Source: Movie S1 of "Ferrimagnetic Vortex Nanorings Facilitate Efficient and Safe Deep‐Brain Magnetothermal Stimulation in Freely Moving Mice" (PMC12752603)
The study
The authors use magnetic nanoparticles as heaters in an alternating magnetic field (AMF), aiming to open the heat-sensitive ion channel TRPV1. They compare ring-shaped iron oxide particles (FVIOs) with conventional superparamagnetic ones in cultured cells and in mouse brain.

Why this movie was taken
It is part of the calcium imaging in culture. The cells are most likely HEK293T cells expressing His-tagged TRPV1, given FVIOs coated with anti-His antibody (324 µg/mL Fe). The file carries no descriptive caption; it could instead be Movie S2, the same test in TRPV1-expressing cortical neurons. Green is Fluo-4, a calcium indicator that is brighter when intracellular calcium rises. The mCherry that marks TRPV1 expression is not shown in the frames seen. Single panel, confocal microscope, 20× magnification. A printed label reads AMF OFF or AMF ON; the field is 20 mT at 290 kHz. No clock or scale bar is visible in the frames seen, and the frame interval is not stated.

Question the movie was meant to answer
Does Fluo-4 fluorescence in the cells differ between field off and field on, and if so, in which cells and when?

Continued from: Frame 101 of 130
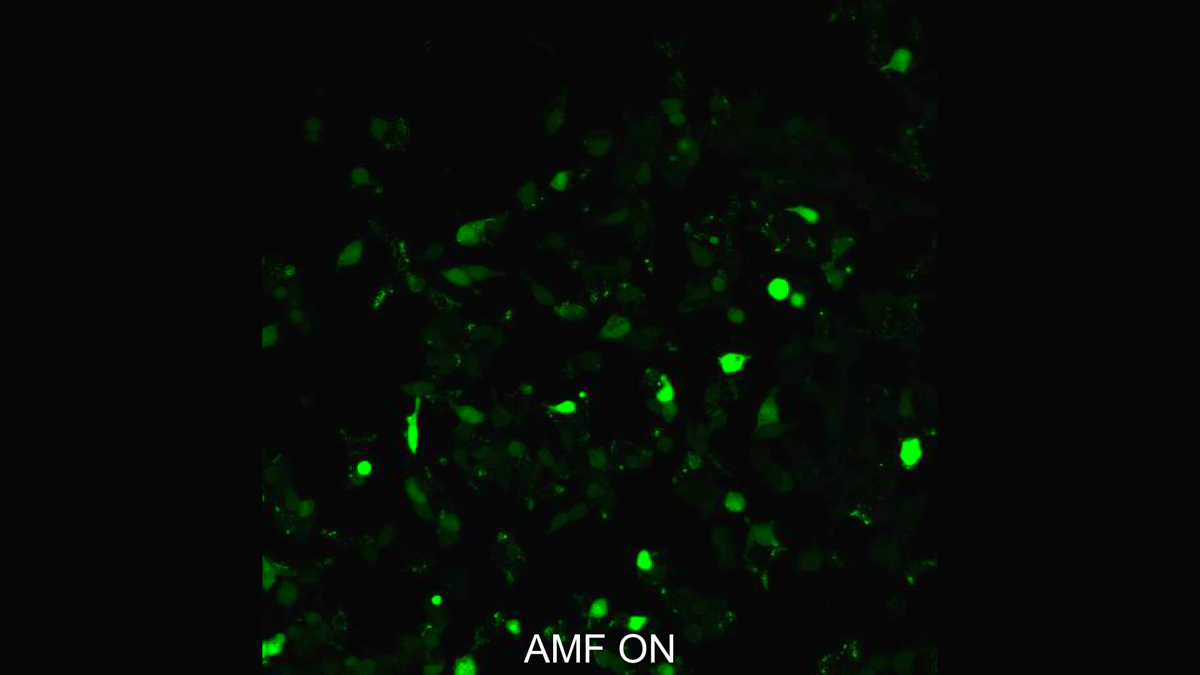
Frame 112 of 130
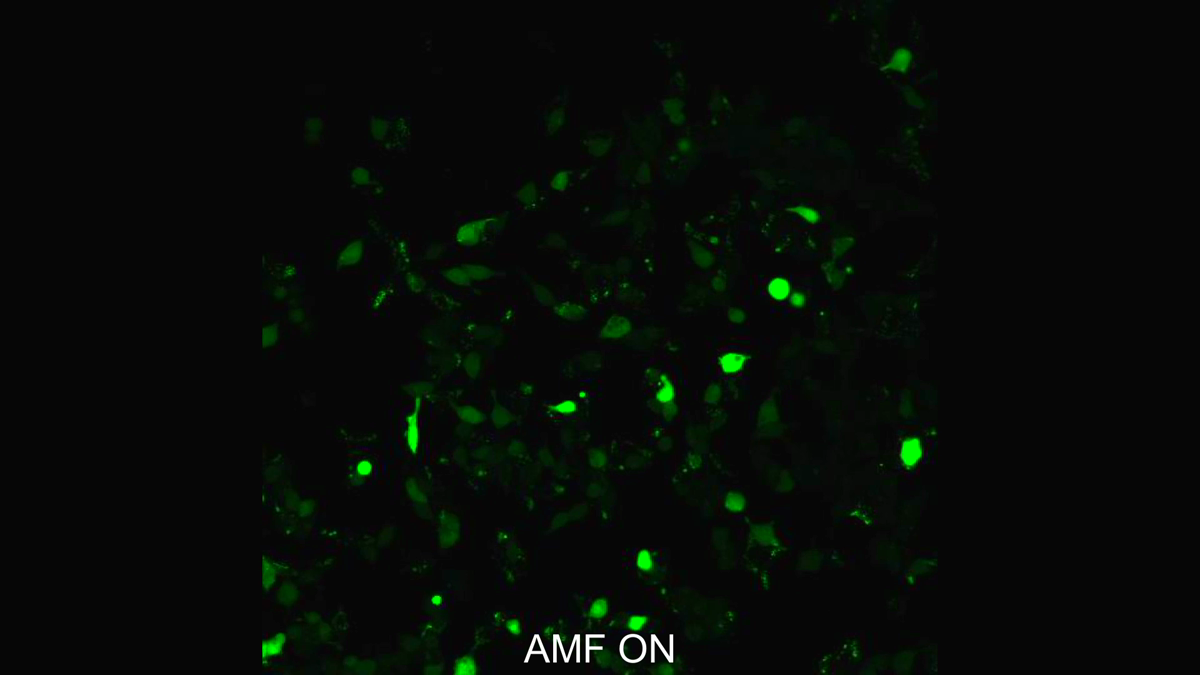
The field-on culture keeps recruiting new calcium transients while older ones resolve. The clearest recovery is in the right-hand pair: the later-firing partner of the spindle-shaped cell, raised since about frame 71, loses most of its signal by frame 112. It held calcium high far longer than the spindle-shaped cell did, yet its pumps still won once entry or release slowed, so sustained field exposure has not overwhelmed clearance there. The upper cell of the elongated pair below the bright spindle-shaped cell also passes its peak and begins to dim.

A cell upper left of the bright round cell rises around frames 105 to 107 and holds. A process-bearing cell beside the recent responder near the teardrop-shaped cell begins to brighten by about frame 107 and is clear by frame 112, some ten to fifteen frames after that neighbour; ATP could link them, or separate TRPV1 thresholds. Later rises appear above this pair, below the bright angular central cell and near the upper-right bright cell. At lower left, the cell that fired before the field brightens again by frame 112, after about seventy quiet frames.

These scattered onsets still suit uneven TRPV1 or nanoring loading, without excluding spontaneous release.

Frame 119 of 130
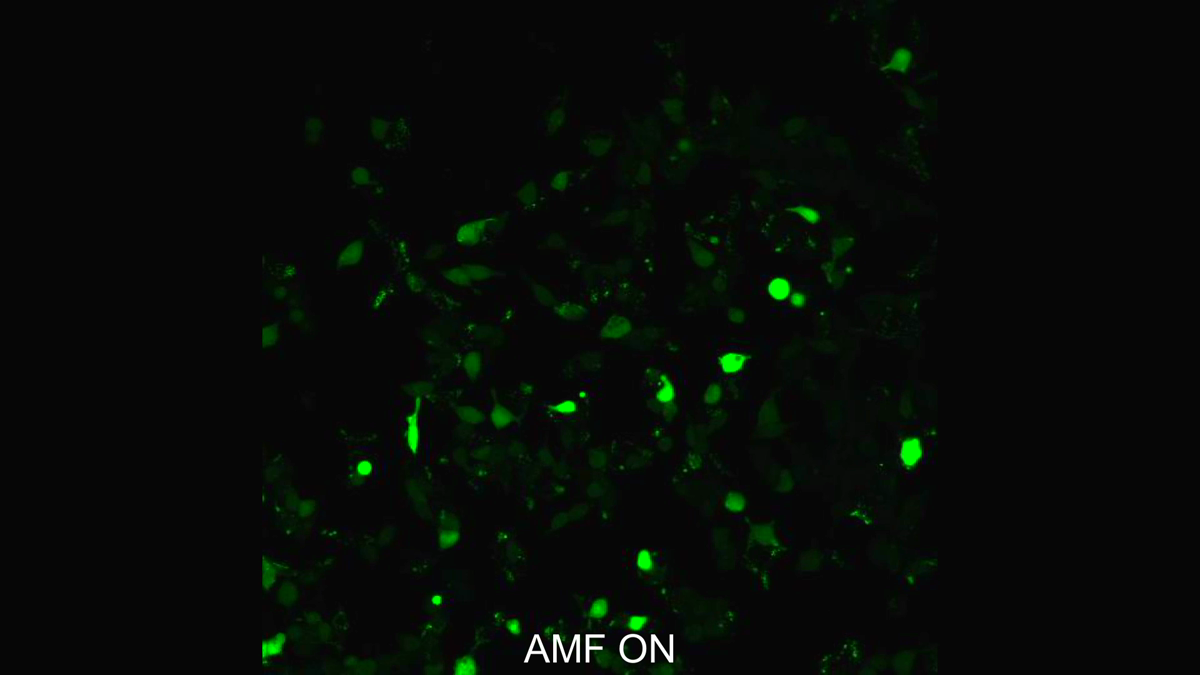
Individual cells still control their calcium separately, with neighbours moving in opposite directions under the field. In the pair near the teardrop-shaped cell, the process-bearing cell climbs again around frames 115 to 119, filling its body and processes, while its earlier-firing partner dims. The cell above them also rises further by about frame 115, as does the one below the bright angular central cell.

The cell that fired before the field now completes a second rise, sharp by frame 114 and close to its first peak in brightness. Its outline matches the first event, and the cell abutting it above is only mildly raised and slowly dimming, so the border between them marks two cells with little calcium exchange rather than compartments of one. This is the clearest repeat responder in the culture. Because it reached much the same height without the field, its second transient need not have anything to do with heating; cycles of ER release and refilling would account for both.

Recovery continues in the elongated pair below the bright spindle-shaped cell, in the cell near the upper-right bright cell and in several central cells. Recruitment remains sparse and asynchronous, so it still cannot separate local TRPV1 heating from spontaneous release.

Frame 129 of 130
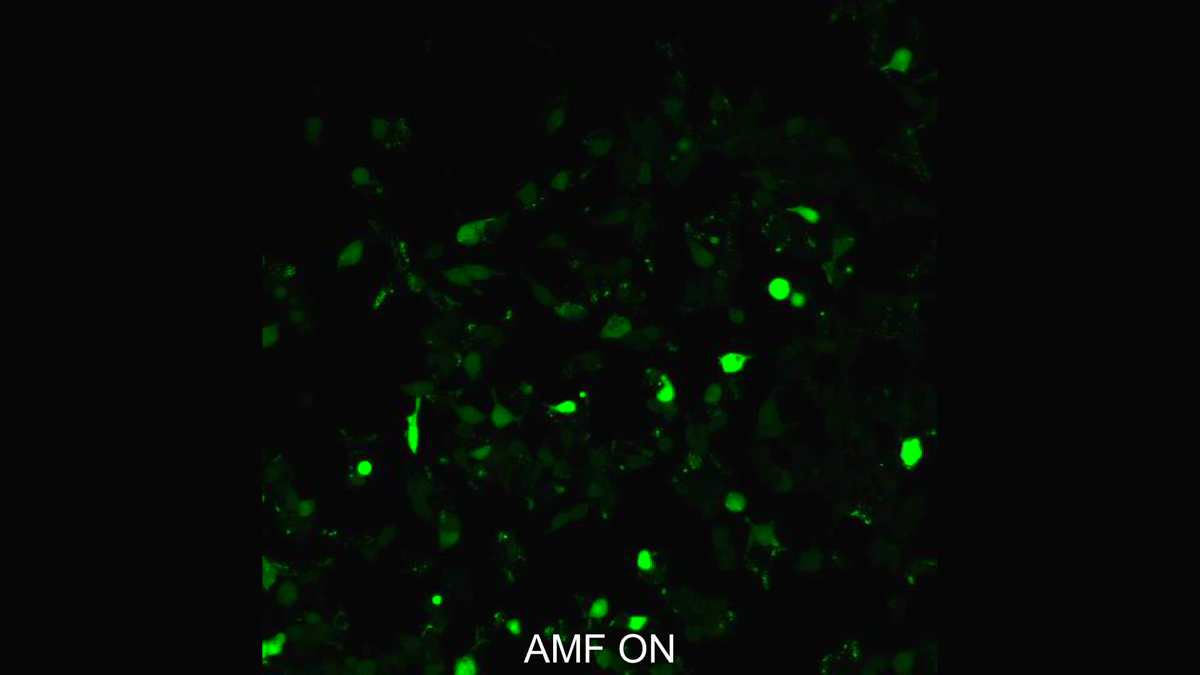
Recovery now outweighs recruitment, so the field-on culture ends without a collective calcium rise. The one clear new response is in a small cell below the process-bearing cell: its Fluo-4 is faintly raised by frame 119, climbs faster from about frame 122 and is still rising at the end, while the process-bearing cell stays high and only slips a little. ATP from that neighbour or its own TRPV1 threshold could explain the timing.

The repeat responder at lower left loses about half its signal by frame 129 but is still clearly brighter than the cell abutting it, so this second transient, like its first, clears more slowly than it rose. The cell above the process-bearing pair, the one under the curved bright cell and several upper-middle cells also lose signal, probably through pumping as entry or release slows.

Overall, onsets were more frequent per frame with the field on, but sparse, asynchronous and already increasing shortly before switch-on. Dim cells that never responded kept a steady signal throughout, so neither bleaching nor a general brightening explains the difference. Without a return to field-off or mCherry, this sequence cannot assign those responses to TRPV1 heating.

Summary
These cultured cells, probably HEK293T, hold cytosolic calcium low with pumps; Fluo-4 brightens when entry or ER release outpaces them. In the intended mechanism, nanorings heat beside TRPV1, the channel opens and calcium enters.

With the field off (frames 1–36), most cells stayed dim, but one rose by frame 9, peaked around frames 12–14 and recovered by 31–34. A central group began rising near frame 28, a lower-edge cell by 34 and a lower-left cell by 36. The field came on at frame 37. The first field-on rises, by frame 45, were mostly beside cells already active. Three well-separated cells with no earlier activity followed around 59–61, and others through the end. Cells raised at one time grew from about three before the field to a dozen by frame 75 and about twenty around frames 101–117, then fell to about fifteen. Most responses were transient while the field stayed on. Nearly all persistently bright cells barely changed. TRPV1 desensitisation plus pumping could explain the recoveries, as could the ending of spontaneous ER release.

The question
Partly. Fluo-4 does differ: more initially dim cells become bright with the field on, but they are a scattered minority, start at different times and often recover. Frames 1–36 show the sparse baseline, frames 37–50 a modest change hard to separate from it, and frames 59–101 the clearest recruitment. Roughly forty onsets were counted in 93 field-on frames against about four to six in 36 field-off frames, so the rate per frame is perhaps three to four times higher; the field-off number is small and was rising before switch-on. No synchronous rise follows switch-on, and dim non-responders stay flat. In other work, only HEK293T cells with both TRPV1 and bound particles took up calcium in the field (PMC5779110). Here, with spontaneous rises, no return to field-off and no visible mCherry, the movie cannot show that TRPV1 heating caused the responses, or that responders carried the channel. Each image is held for about two frames, so timings are good to two or three frames.

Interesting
1. Touching cells keep different calcium time courses. In the right-hand pair, the spindle-shaped cell rose from about frame 59 and was near baseline by 94, while its partner rose from about frame 71 and stayed raised past 107. This suggests weak calcium coupling, with uneven TRPV1, nanoring binding or clearance (timing difference: confident; cause: uncertain). Test by matching mCherry and particle load to each trace, and by dye transfer for coupling.

2. Some neighbours fire in sequence: the right-hand pair (about frames 59 and 71), the pair near the teardrop-shaped cell (about 96 and 107–112) and the elongated pair below the bright spindle-shaped cell (about 73 and 96). ATP signalling is possible, but the lags vary and chance would give some such pairs (low confidence). Test with apyrase or P2 receptor blockers, and compare lags with shuffled cell positions.

3. One lower-left cell fired twice, peaking around frames 13 and 119, to nearly the same brightness with the field off and on (repeat: confident; source: uncertain). It shows that spontaneous release alone can produce a transient as large as many field-on ones. Test with calcium-free medium, thapsigargin and a TRPV1 blocker, and with a longer field-off baseline.

